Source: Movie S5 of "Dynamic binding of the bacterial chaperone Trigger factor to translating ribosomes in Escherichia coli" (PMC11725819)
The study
The authors track single fluorescently labelled TF molecules in growing E. coli to study how TF interacts with ribosomes carrying nascent chains (RNCs). Tracks are fitted with a hidden Markov model that assigns each step to a diffusion state.

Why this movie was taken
It is an example track of a mutant, TF FRK/AAA-Halo, in which FRK in the ribosome-binding motif is changed to AAA. It is expressed at leaky level from a plasmid in a TF knockout strain, for comparison with unmutated TF-Halo. Single panel: greyscale fluorescence, where the bright spot is HaloTag-fused protein labelled with JFX549 dye; orange lines are cell outlines from phase contrast. The track is coloured by state in a 4-state model: yellow, state 1 (assigned to long RNC binding); magenta, state 2 (short RNC binding); green, state 3 (free). A small blue mark near the spot is not explained. Camera exposure 5 ms per frame (3 ms illumination), 100 frames, played 10 times slower than reality. Scale bar 1 µm.

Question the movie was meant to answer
How does a single molecule of this mutant move within the cell, and which diffusion states are its steps assigned to over time?

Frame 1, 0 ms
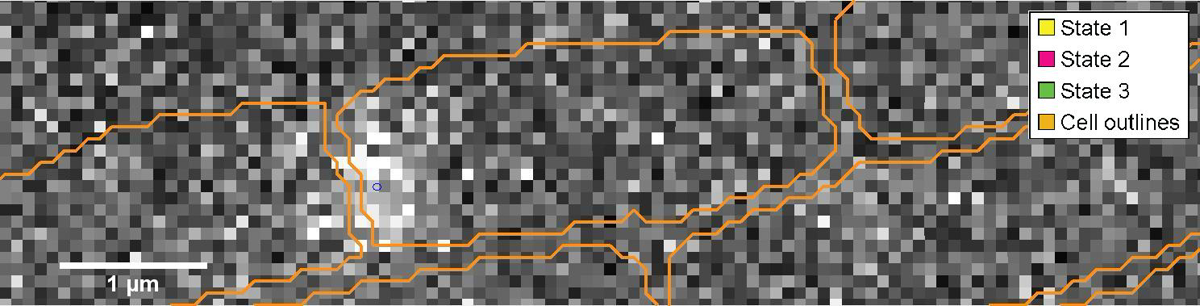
Trigger factor (TF) is the chaperone that meets new proteins as they leave the *E. coli* ribosome. From other work, its N-terminal domain docks on ribosomal protein L23 beside the exit tunnel, largely through the FRK motif, and its cradle-like body shields the emerging chain. TF cycles on and off: bound to a ribosome with a nascent chain it should move as slowly as that large complex, while released TF should cover several tenths of a micrometre in one 5 ms frame and need from a few hundred milliseconds to a second to cross a cell. Diffusion speed therefore serves as a readout of binding. In this mutant, AAA replaces FRK, so docking should be weakened and free diffusion should dominate, although contact with the nascent chain itself could still slow the molecule; a smaller slow fraction of this mutant did persist in living cells (PMC9452904). The cells lack native TF, so no unmutated copy competes for ribosomes.

Here, one TF FRK/AAA-Halo molecule appears to sit near one pole of the central cell. Its JFX549 signal is broad and spills over the outline into the abutting cell's pole, probably through optical blur plus movement during the 3 ms illumination rather than any crossing between cells. Ribosomes are known to be enriched at poles outside the nucleoid, but a single position cannot show binding. No step has been drawn yet, so its diffusion state is still undetermined.

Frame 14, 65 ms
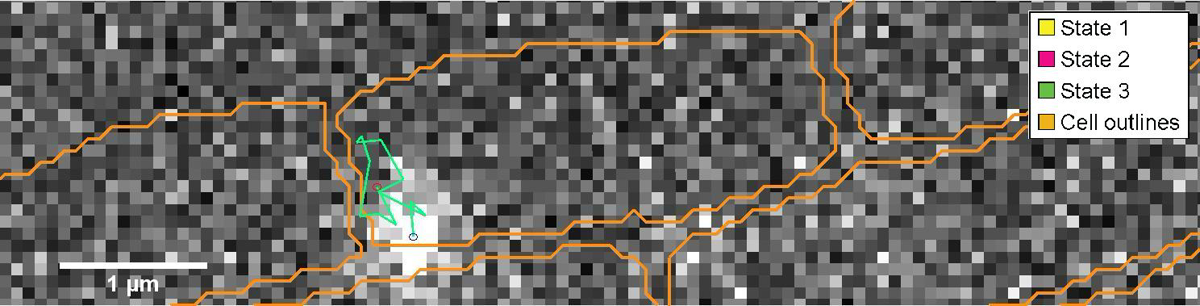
The mutant TF molecule is diffusing as free protein through the polar cytoplasm, not riding on a ribosome. Every step so far is assigned to state 3: it wanders to the cell boundary, runs along the polar cap, then turns back inward and toward the cell's side. Many steps reach about 0.2–0.4 µm in 5 ms, an apparent 3 µm²/s or so, more than ten times the roughly 0.2 µm²/s reported for translating ribosomes (PMC5461404). Short steps around 10–20 and 30–35 ms fit random diffusion and were not scored as pauses. At 15 ms the JFX549 signal lies almost 0.2 µm from the marked position, over the boundary, so that part of the path is uncertain.

This is what weakened docking should produce: the molecule probably collides with many ribosomes in this region without being held, although contacts shorter than a frame would go undetected. The envelope turns it back, and the brief overshoot of the outline probably reflects localization or outline error.

Staying at one pole does not imply tethering, because at this pace traversing the cell's length should take a second or more.

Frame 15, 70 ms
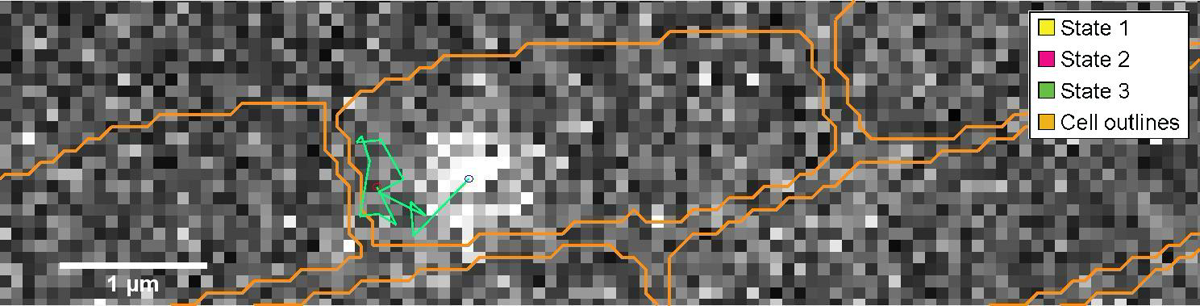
The mutant TF molecule makes its longest step of this stretch, leaving the side of the polar region for the cell interior as free protein. It covers about 0.55 µm in 5 ms, and the step is again assigned to state 3. A ribosome-sized complex could not plausibly move that far in one frame, so the molecule was almost certainly not docked. This supports the earlier reading that its stay near the pole was chance wandering between walls rather than tethering.

One long step need not mean faster or directed transport: at a free diffusion coefficient of about 5 µm²/s, roughly one step in twenty would be this long. The JFX549 signal is also broader and patchier than before, probably because the molecule kept moving during the 3 ms illumination, perhaps with some drift out of focus, so the endpoint is less certain. The molecule may now be nearing the nucleoid, which is unlabelled here; a small free chaperone can probably enter it more easily than translating ribosomes can.

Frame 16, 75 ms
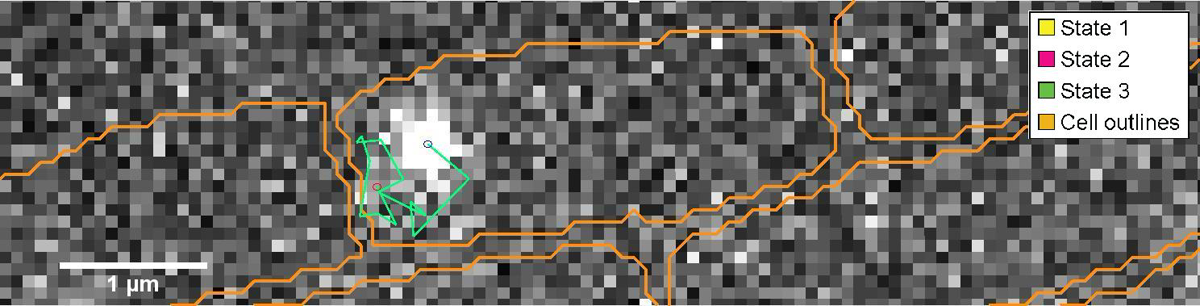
The mutant TF molecule keeps diffusing as free protein, turning roughly at a right angle and coming back toward the pole instead of continuing into the cell interior. This step covers about 0.37 µm in 5 ms and is again assigned to state 3, too far for a bulky ribosome complex. Such an abrupt change of direction is expected of random diffusion and argues against the previous long step having been directed transport. Over the last 10 ms the molecule has gone from beside the cell's side wall to about mid-width.

The possible approach to the nucleoid that I raised was not followed up. The nucleoid could have hindered it, but chance alone explains the turn.

The JFX549 signal is now more compact, probably because the molecule moved less during the 3 ms illumination or lies nearer focus. A brief contact could also do this, but only a run of short steps would support binding.

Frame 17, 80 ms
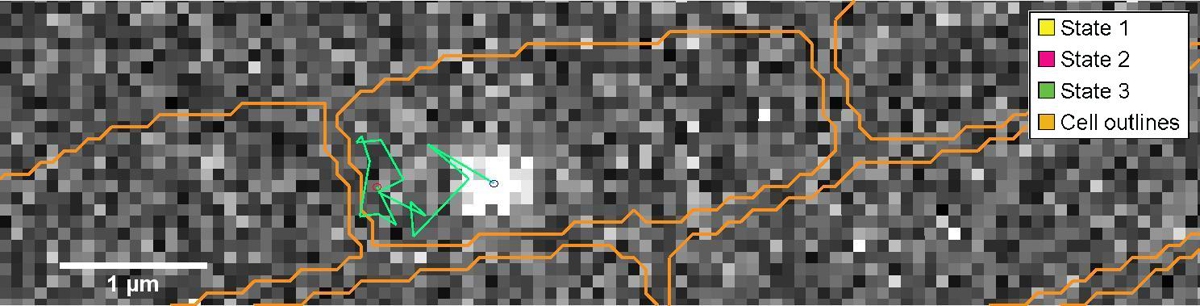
The mutant TF molecule nearly reverses its last step and moves away from the pole, still free and now deeper in the cell than at any earlier point. It covers about 0.52 µm in 5 ms, again in state 3, and ends just beyond where it was at 70 ms, roughly 1 µm from the polar wall. Such back-and-forth movement is expected of random diffusion, with no sign of ribosome capture.

Two of the last three steps exceed 0.5 µm, so my estimate of about 5 µm²/s may be too low. The polar walls probably shortened earlier steps by turning the molecule back, although three steps are too few to set a new value, and motion blur adds error.

At this distance from the pole the molecule is probably level with the nucleoid, so the approach I said was not followed up has resumed. A two-dimensional track cannot tell whether it is entering the DNA region or passing above or below it.

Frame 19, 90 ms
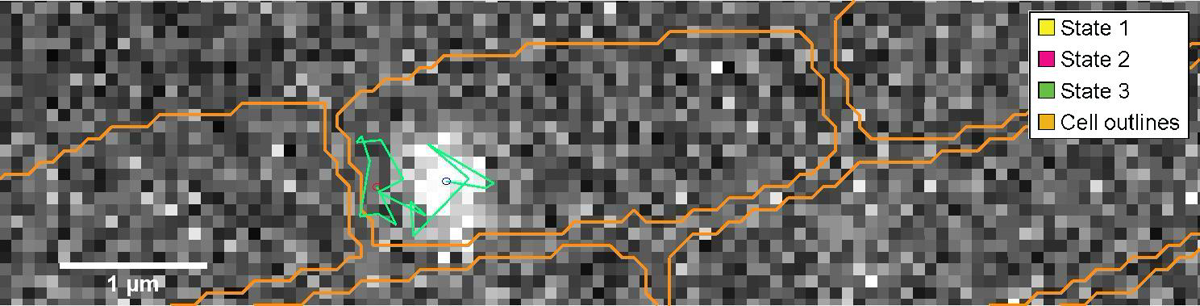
The mutant TF molecule barely moves for one frame and then sets off back toward the pole, and both steps are assigned to state 3. It shifts only about 0.07 µm by 85 ms, close to what localization error alone could produce, then about 0.27 µm by 90 ms, ending roughly 0.6 µm from the polar wall.

The pause resembles ribosome binding but is weak evidence for it: at about 5 µm²/s, some one in twenty free steps would be this short. The model weighs each step with its neighbours, so an isolated short step between long ones is most likely to be scored as free. The irregular JFX549 signal at 85 ms also suggests the molecule moved during the exposure and happened to end near where it began. A contact of a few milliseconds with a ribosome or nascent chain remains possible but could not be resolved.

These shorter steps weaken my suggestion that 5 µm²/s is too low.

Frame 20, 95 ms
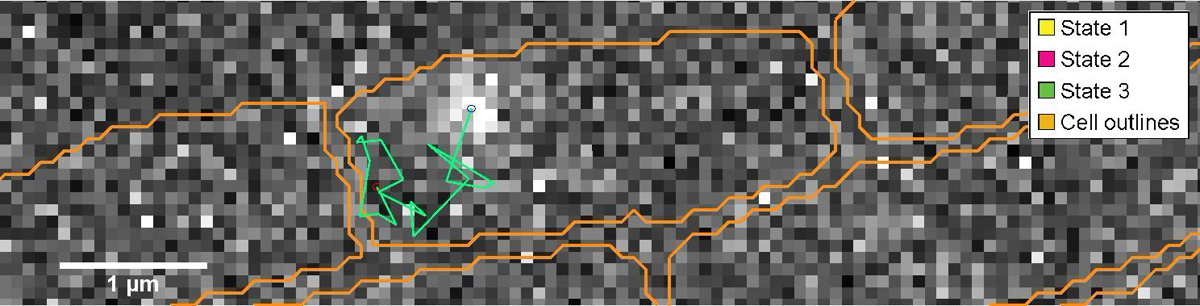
The mutant TF molecule is free and crossing the cell's width, passing from one side of the long axis to the other in a single step of about 0.53 µm, again assigned to state 3. A molecule held on a ribosome should not travel that far in 5 ms, so any contact behind the short step at 85 ms did not develop into stable binding. The return toward the pole stopped after one frame, as expected of a random walk.

Three of the last six steps exceed 0.5 µm, and the six together imply roughly 9 µm²/s, so 5 µm²/s again looks too low for the molecule away from the polar walls. Six steps, counted from a long one, leave a wide error.

Since 65 ms the molecule has moved from near one side wall to about 0.35 µm from the opposite one. If the nucleoid lies at this level, it did not stop the crossing, whether the molecule went through the DNA region or around it.

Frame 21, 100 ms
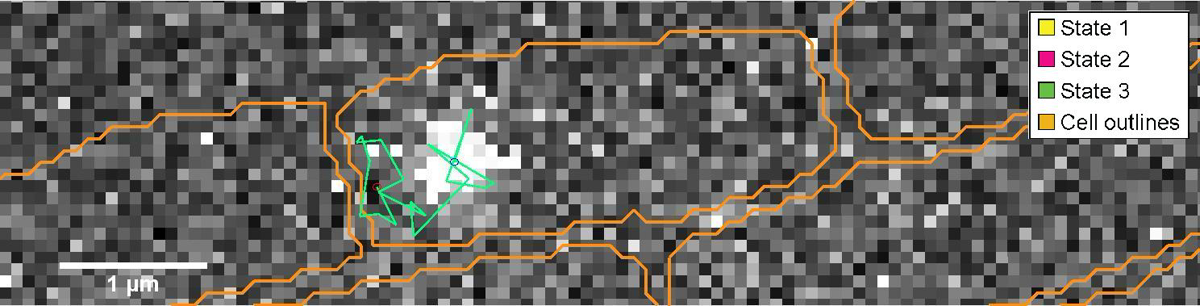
The mutant TF molecule remains free and doubles back from the side of the cell to near the long axis, almost retracing its last step. It covers about 0.38 µm in 5 ms, again in state 3, and stops roughly 0.7 µm from the polar wall. The wall was still about 0.35 µm away at 95 ms, so this may be a chance reversal or a rebound within the unseen part of the frame. Including this step leaves the local estimate between 8 and 9 µm²/s.

The JFX549 signal is now broader and brighter than at 95 ms, but no brighter than at 55 ms, so it stays within the range this one molecule has already shown and needs no second molecule. Movement during the 3 ms illumination probably spreads it, and chance variation in dye emission or a return toward focus could account for the gain.

After 100 ms, no step has been assigned to either bound state. That fits weakened ribosome docking, but one short track cannot show how rarely this mutant binds.

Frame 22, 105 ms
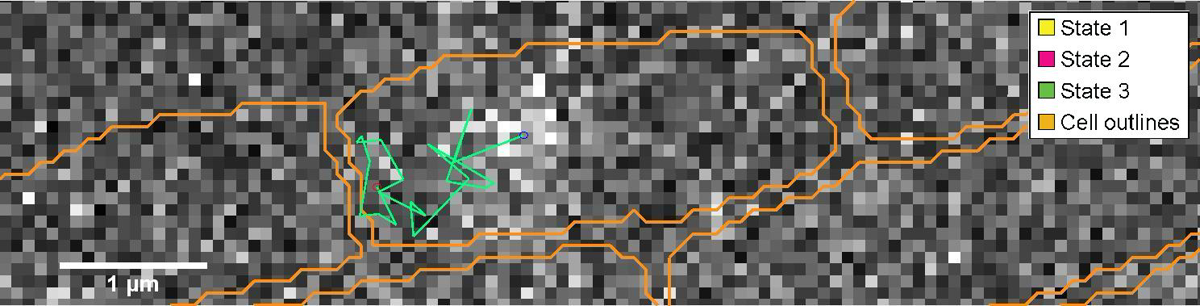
The mutant TF molecule has broken out of its local back-and-forth and gone deeper into the cell, still as free protein. It covers about 0.5 µm in 5 ms, assigned to state 3, and ends roughly 1.2 µm from the polar wall, its farthest point yet and about a third of the cell's length.

Ordinary diffusion explains this advance. Since 65 ms the molecule has moved about 0.8 µm along the cell in 40 ms, close to the 0.85 µm typical at 9 µm²/s, so neither directed transport nor a tether is needed. At that rate the crossing time would be nearer 0.6 s than the second or more suggested by its slower movement at the pole.

The JFX549 signal is dimmer and scattered, probably because motion spread the photons, perhaps with defocus, so this endpoint is uncertain. No distinct second spot appears, as expected of a single labelled molecule.

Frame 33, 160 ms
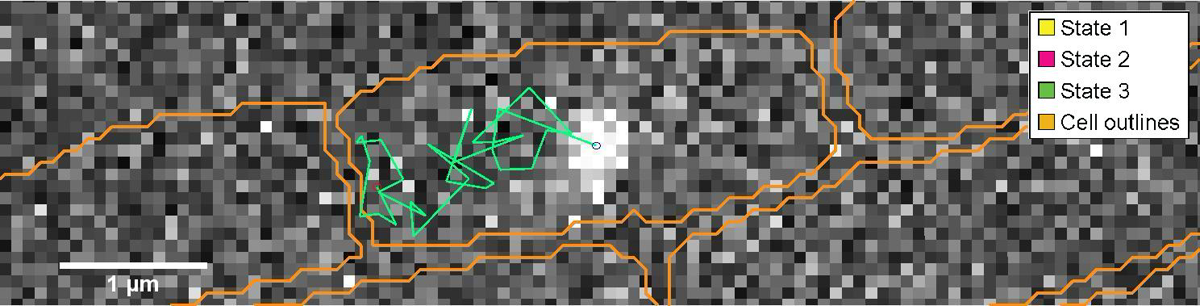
The mutant TF molecule reaches roughly mid-cell, still free: every step is assigned to state 3. The escape I described at 105 ms did not last. The molecule drifted back to about 0.8 µm from the polar wall by 115 ms, made a loop across the cell's width, then jumped about 0.7 µm in the final 5 ms, its longest step yet, to about 1.7 µm from the pole.

The slowest stretch, about 0.14 µm net from 140 to 150 ms, is weak evidence of contact with a ribosome or nascent chain. The 145 ms position lies exactly halfway between its neighbours while the JFX549 signal is weak, scattered and about 0.13 µm away, so it was probably filled in across a missed detection and the two tiny steps were not really measured. A held molecule should give a compact spot, and free diffusion would produce so small a net shift in 10 ms roughly one time in twelve. It was probably chance.

These eleven steps imply about 6 µm²/s, so my 9 was probably too high; pooling since 65 ms gives roughly 7. No barrier stopped the molecule reaching mid-cell, though the unlabelled nucleoid's position remains unknown.

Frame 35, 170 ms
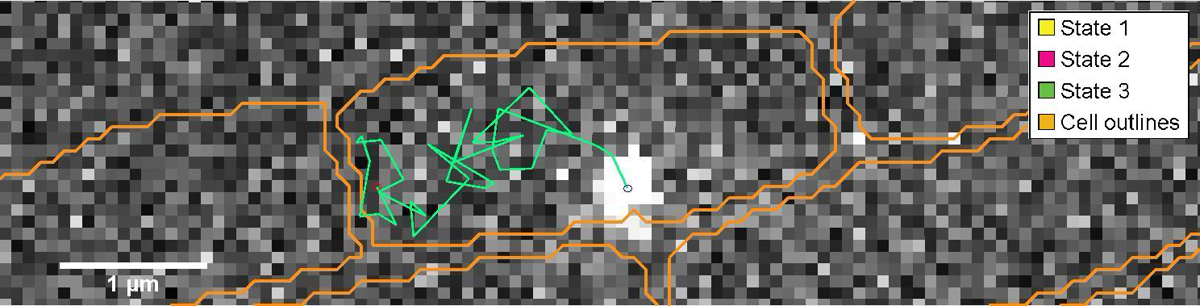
The mutant TF molecule slows for two steps as it goes just past mid-cell and toward the side wall, but both steps are still assigned to state 3, so the model reads this as free diffusion. It moves about 0.12 µm by 165 ms and 0.25 µm by 170 ms, ending roughly 0.2 µm from the envelope and 1.9 µm from the starting pole.

At about 7 µm²/s, free diffusion would give two steps this short roughly one time in ten, so no binding is needed. The broad JFX549 signal at 165 ms also points to movement during the exposure. A brief contact with a ribosome or nascent chain remains possible; continued short steps would strengthen that case.

By 170 ms the signal is strong and spills past the outline, which probably reflects blur close to the wall. Closeness to the inner membrane is not evidence of capture by ribosomes working there, and the envelope should soon turn a free molecule back.

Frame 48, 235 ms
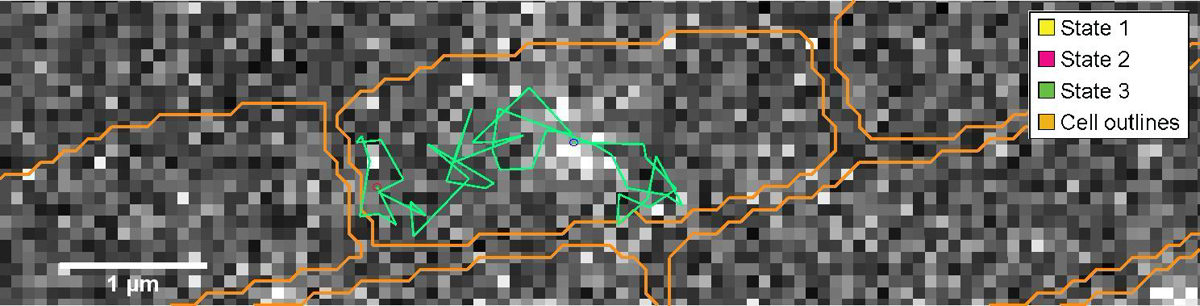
The mutant TF molecule stays free while it explores the side wall just past mid-cell, then heads back toward its starting pole, with every step still assigned to state 3. The short steps I noted at 165–170 ms do continue, three more of about 0.13 µm by 185 ms, making the slowest run of the track so far. But the five steps all point roughly the same way and carry the molecule about 0.7 µm in 25 ms, to the wall about 2.2 µm from its starting pole, which is what free diffusion would cover and a ribosome-held molecule could not. It then swings inward, touches the wall at 200 ms and turns back, as the envelope should make a free molecule do. By 235 ms it has returned to about 1.6 µm, roughly 0.5 µm in the last 10 ms; almost no JFX549 signal lies at the 230 ms mark, which sits halfway along a straight line, so it was probably filled in.

The loop near the wall is slower than the preceding movement: the interval implies only about 3 µm²/s, which chance alone would rarely give at 7. Confinement by the wall probably contributes, as at the pole, and contacts shorter than a frame may too. The pooled estimate since 65 ms falls to roughly 5 µm²/s, so 7 was probably too high as an average for the track.

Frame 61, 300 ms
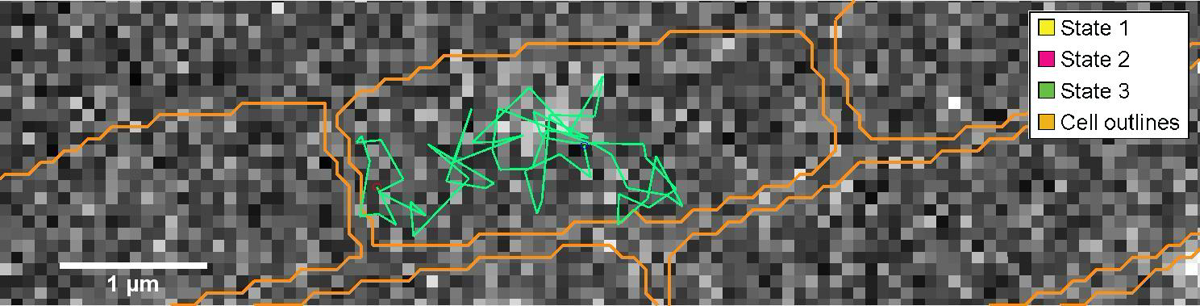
The mutant TF molecule searches the middle of the cell as free protein, with all thirteen new steps assigned to state 3. It crosses to about 0.15 µm from one side wall by 280 ms, including one step of about 0.6 µm, then turns back. The shift of about 0.1 µm at 280 ms resembles a pause, but departure on the next frame argues against stable docking.

These steps imply about 5 µm²/s, supporting the lower estimate. The molecule ends almost where it was at 235 ms, having explored about 0.9 µm across the cell and 0.6 µm along it. Free diffusion at this rate would keep so small a lengthwise range about one time in ten over 65 ms, and a long track should contain such a stretch, so no obstacle is needed. Ribosome tethering could not allow such wide crossings.

At 300 ms no JFX549 signal rises above background at the marked position, so this endpoint is not a real detection; defocus, blinking or approaching bleaching are all possible.

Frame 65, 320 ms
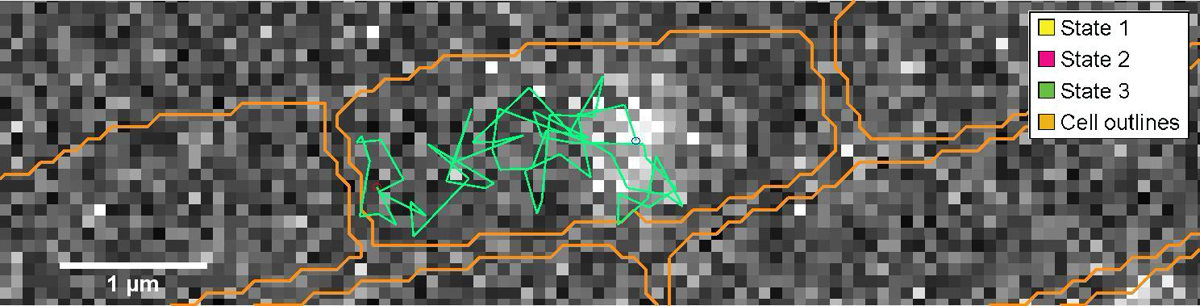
The mutant TF molecule pauses for one frame and then moves on past mid-cell, still scored as free: all four new steps are state 3. It shifts only about 0.04 µm between 305 and 310 ms, with a clear JFX549 signal in nearly the same place in both frames, which makes this a better candidate for a brief ribosome or nascent-chain contact than the earlier pauses. The signal is irregular rather than compact, however, and at 5 µm²/s a step this short should occur about once in sixty, so one is expected in a track this long. How the molecule arrived is unknown, because the 300 ms position lies exactly halfway between its neighbours and was evidently filled in across a missed detection. Steps of 0.25–0.3 µm follow at once, so any contact did not last.

The molecule ends about 1.9–2.0 µm from its starting pole, leaving the region it had been searching. The renewed signal makes bleaching an unlikely cause of the blank frame at 300 ms; defocus or blinking fits better. At 320 ms the signal is broad, probably from motion, so the endpoint is uncertain.

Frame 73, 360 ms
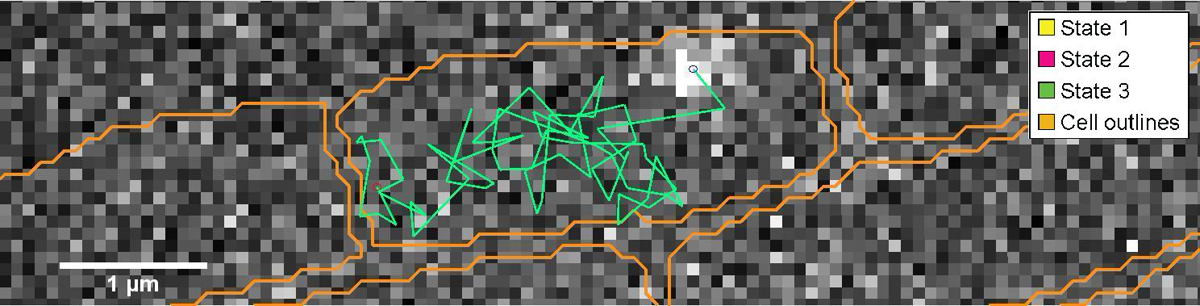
The mutant TF molecule breaks out of the mid-cell region and enters the half of the cell it had not yet visited, still as free protein, with all new steps in state 3. Until 345 ms it loops around mid-cell, mostly in steps of about 0.25–0.35 µm. A shift of only about 0.05 µm at 340 ms is again weak evidence of contact, because the JFX549 signal there is faint and diffuse. By 355 ms it is roughly 0.85 µm away and about 2.6 µm from its starting pole, its farthest point, before turning toward the side wall.

At 350 ms the signal is too faint and diffuse to give a clear spot, and the marked position lies exactly halfway along the line, so the tracker evidently bridged a missed detection and the line spans 10 ms. Free diffusion at 5 µm²/s would cover that distance about once in forty, plausible in a track this long; a link to another molecule is possible, though no spot remains behind.

This crossing shows that the molecule was not confined to mid-cell. The compact final spot, about 0.25 µm from the envelope, alone does not show binding.

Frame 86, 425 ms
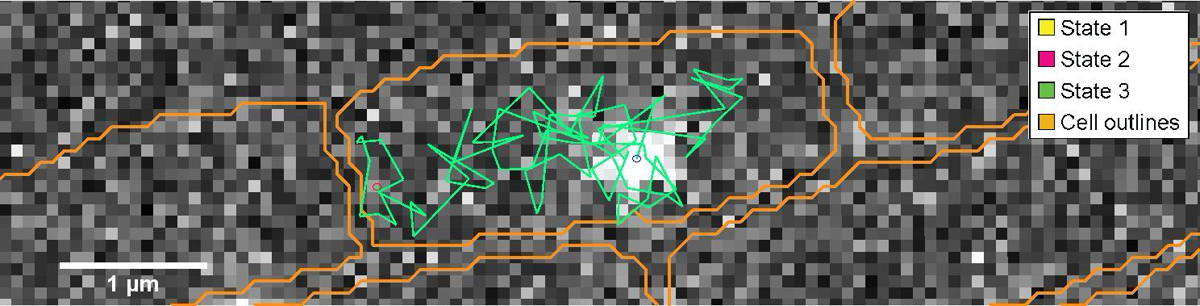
The mutant TF molecule briefly explores the newly entered half of the cell, then returns to mid-cell as free protein, with all new steps assigned to state 3. Until about 390 ms it zigzags near the side wall, reaching roughly 2.7 µm from its starting pole but stopping about 0.6 µm short of the opposite one. Two shifts of about 0.1 µm between 365 and 375 ms are a weak hint of contact: the JFX549 signal at 375 ms is diffuse, and free diffusion would produce such a pair once or twice in a track this long.

The molecule then jumps about 0.7 µm back toward mid-cell by 405 ms, although the faint signal there makes that endpoint uncertain. It starts outward again with a step of almost 0.6 µm at 415 ms, then turns back and ends about 2.0 µm from its starting pole at 425 ms. Such reversals are expected of a random walk. The resolved steps again imply about 5–6 µm²/s, so this return needs no attraction or directed transport.

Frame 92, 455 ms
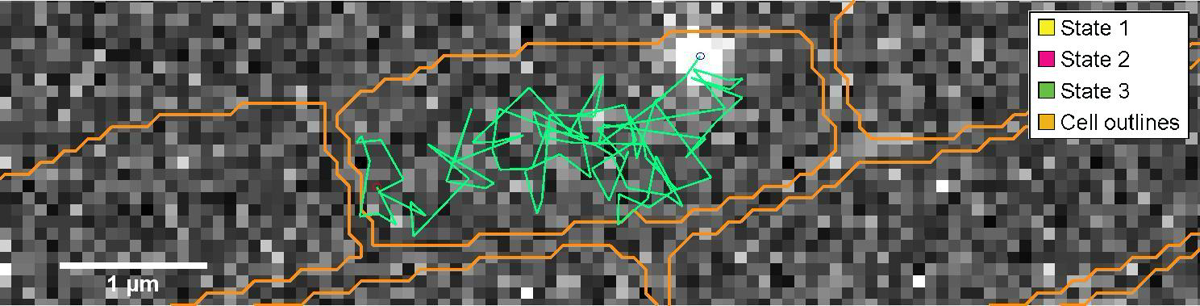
The mutant TF molecule sweeps across nearly the full width of the cell as free protein, and all six new steps are assigned to state 3. From mid-cell it dips toward one side wall by 435–440 ms, then doubles back and comes within about 0.2 µm of the opposite wall by 455 ms, crossing about 0.8 µm in 15 ms. Two steps of about 0.6 µm rule out lasting attachment to a ribosome, although the scattered JFX549 signal at 445 ms makes one of those endpoints uncertain.

These steps imply about 8 µm²/s, but six are too few to revise the track's average of about 5.

The last step is shorter, about 0.18 µm, with a strong, compact signal. Free diffusion gives a step this short about one time in four, and the nearby wall probably limits movement too, so this is not evidence of capture.

